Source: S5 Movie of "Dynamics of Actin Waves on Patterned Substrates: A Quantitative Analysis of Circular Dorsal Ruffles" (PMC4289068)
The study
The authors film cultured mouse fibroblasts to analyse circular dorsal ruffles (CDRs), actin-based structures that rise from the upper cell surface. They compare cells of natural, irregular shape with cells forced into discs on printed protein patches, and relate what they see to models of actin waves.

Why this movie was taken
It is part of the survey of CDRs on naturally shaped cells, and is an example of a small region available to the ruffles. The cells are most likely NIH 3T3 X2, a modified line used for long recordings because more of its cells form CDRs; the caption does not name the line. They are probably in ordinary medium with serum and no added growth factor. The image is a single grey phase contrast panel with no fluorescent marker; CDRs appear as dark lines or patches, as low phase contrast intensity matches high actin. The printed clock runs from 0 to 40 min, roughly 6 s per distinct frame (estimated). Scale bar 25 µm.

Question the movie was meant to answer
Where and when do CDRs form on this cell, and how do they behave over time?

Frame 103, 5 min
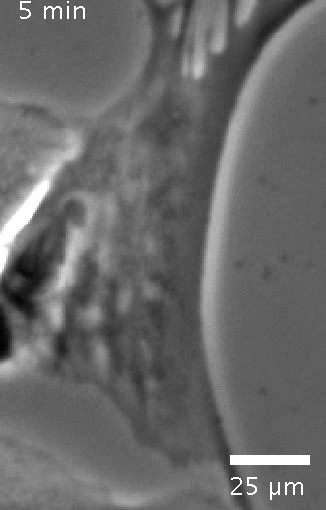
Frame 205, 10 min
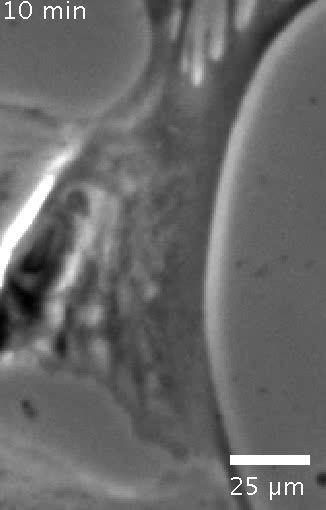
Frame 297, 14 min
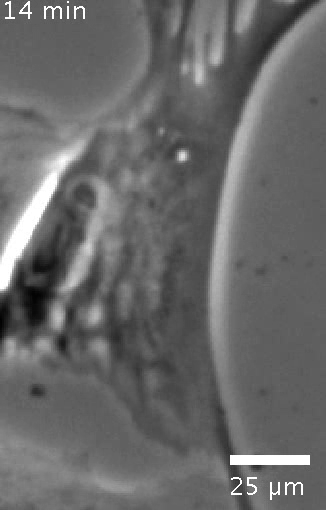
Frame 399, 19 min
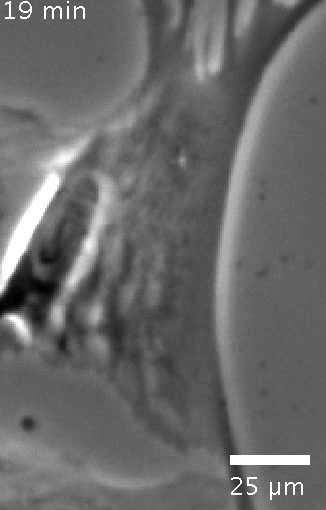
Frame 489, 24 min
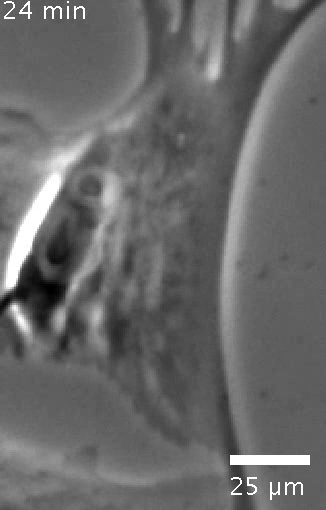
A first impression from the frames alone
Starting points vary but the final disc keeps similar dimensions, suggesting a pre-set permissive domain. The frames show actin first darkening in different parts of the neck, sometimes as a compact seed and sometimes as scattered fragments. Each event still ends as a sharp disc of about 20 to 27 µm, at a similar distance from the free edge. The discs at frames 24, 234, 537 and 770 are mottled across the interior rather than thin rings around a cleared centre. A freely expanding wave from a moving seed should give outlines that follow the seed. A similar outline from different seeds suggests that the patch has boundaries set beforehand by thickness, lipid composition, tension or adhesions, and that it switches on nearly together inside them (inference).

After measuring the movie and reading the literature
Repeated ruffles reach similar size from varied starts
In a narrow part of one mouse fibroblast, eight successive actin ruffles began at different spots or scattered fragments and ended as discs of roughly 19 to 26 µm, and in at least five of the eight the darkening spread outward from the start over tens of seconds instead of switching on all at once, so a hidden pre-marked patch is not needed, though what stops the spread was not tested.

Circular dorsal ruffles are actin walls that rise from the upper surface of a cell, widen and close. One fibroblast here makes eight in the same narrow neck within 40 minutes. The first reader saw varied starting points but similar final discs, and proposed a patch with borders set beforehand that switches on nearly together.

What this movie cannot test comes first. It has one grey channel and one cell, so it cannot show whether a border exists before actin rises, and the space available was not varied.

The observation holds approximately. All eight discs measure 19 to 26 µm (mean 23.4, spread 11%), although area varies from 289 to 537 µm². Four starts are compact and four fragmented or diffuse, 2 to 6 µm from the final centre. Interiors are mottled, but rims or arcs appear in five of eight while they open.

The idea of switching on together is not supported. Local onset spreads over 41 to 100 seconds, and in five of eight events it comes later farther from the start, whichever threshold or seed definition is used; event 1 is weak, and events 2 and 3 depend on those choices. A visibly expanding ring in another cell gives the same kind of signal (0.79). Event 7 holds a small patch for about 24 seconds and then grows again. The territory shifts with the cell edge while the dish stays still.

What stops the discs is untested. Cell edges flank the neck, but the lower border has no landmark, so limited growth must be added, by inference. Some results lean towards a partly fixed territory: outline centres scatter less about a fixed point than about their starts, and matching starts to discs is not significantly better than shuffling (p = 0.21). Early arrival on the near side is robust in only two of eight events, and the per-event test cannot reach significance. A hidden stop line therefore stays possible, at about one in ten as a new finding.

In a second small-region cell, ruffles recur at similar size but shift by about 14 µm by eye. Two roomier cells show a single main ring and cannot test recurrence.

The source paper already reports growth from points, repeated appearance at one position and size limited by nucleus and edge, and its Figure 2 shows this cell. Related work describes bistable fronts, recurrent ruffles in one location and growing PIP3 domains that stall. What is left is an event-by-event measurement in one cell: a modest addition to known behaviour.

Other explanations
1. Pre-set permissive domain with hidden boundaries, about 18% (as a stop line for a wave; simultaneous switching inside it is much less likely). For: the scatter and shuffle results above. Against: outward onset in 5 of 8, event 7 pausing well inside the final outline, area CV 20%, territory moving with the cell, S1 sites shifting. Not testable here: whether the border precedes actin.
2. Free wave of fixed lifetime centred on its seed, about 9%. For: similar sizes, onset ordered from seed. Against: seeds 2-6 µm off centre; near side reached early and far side late, robust only in 2 of 8 events (5, 6), seed-dependent in 4 and 8, and absent or seed-dependent in 1, 2, 3 and 7. So this rival is weakened, not excluded.
3. Seed misread (residue from the previous event, vesicles, sub-threshold ring), about 3% as a full explanation but a real limit for events 1, 2, 3 and 8: event 2 starts on leftover darkening and its rho changes sign with the seed chosen.
4. Drift or focus: unlikely as main cause; substrate drift under 1 px. One brief brightness rise near frame 645 touches event 7 only.

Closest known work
Nearest: PMC4289068, the source (opened): same cell; already reports point origin, repeated appearance at one position and size limited by geometry. Left as new: only the event-by-event comparison of seed, onset order and final outline in one cell.
PMC5481797 (opened at passages): bistable actin fronts, reversal and pinning, about 0.18 µm/s; says growth-factor-induced ruffles lack a pronounced expansion and models simultaneous perturbation of a domain; leaves out periodic patterns under confinement.
PMC5902610 (opened at passages): ruffles forming repeatedly in the same location in RAB35-expressing fibroblasts, about every 20 min; no seed analysis in the passages read.
PMC7616836 and PMC7614961 (opened at passages): in Dictyostelium, PIP3 domains expand from small origins and stall; a growing template, not a pre-set one.
PMC5154761 and PMC8479871 (search abstracts only): PIP3 patch as cup template; curvature pinning of waves.

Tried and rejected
Threshold segmentation missed bright-halo parts; its hull version took in specks in events 6-8, so hull sizes, overlap scores, regressions and the speeds for events 6-8 were dropped in favour of gradient-traced outlines, themselves started from hand-read boxes. Whole-image registration was unreliable because the cell moves. Onset maps cover 54-86% of each outline, as halo hides darkening on one side.
Sector p-values of 0.002-0.003 from a check are withdrawn: neighbouring sectors are not independent, and a circular-shift test gives at best 0.08 per event.
Regression of outline centre on seed: laboratory frame x slope 0.54, p = 0.001, mostly shared drift; edge frame x p = 0.27, y p = 0.55; detrended x slope 0.24, p = 0.02, detrended y p = 0.61. Only one of the four drift-corrected fits is significant, so partial seed dependence is not claimed as shown.

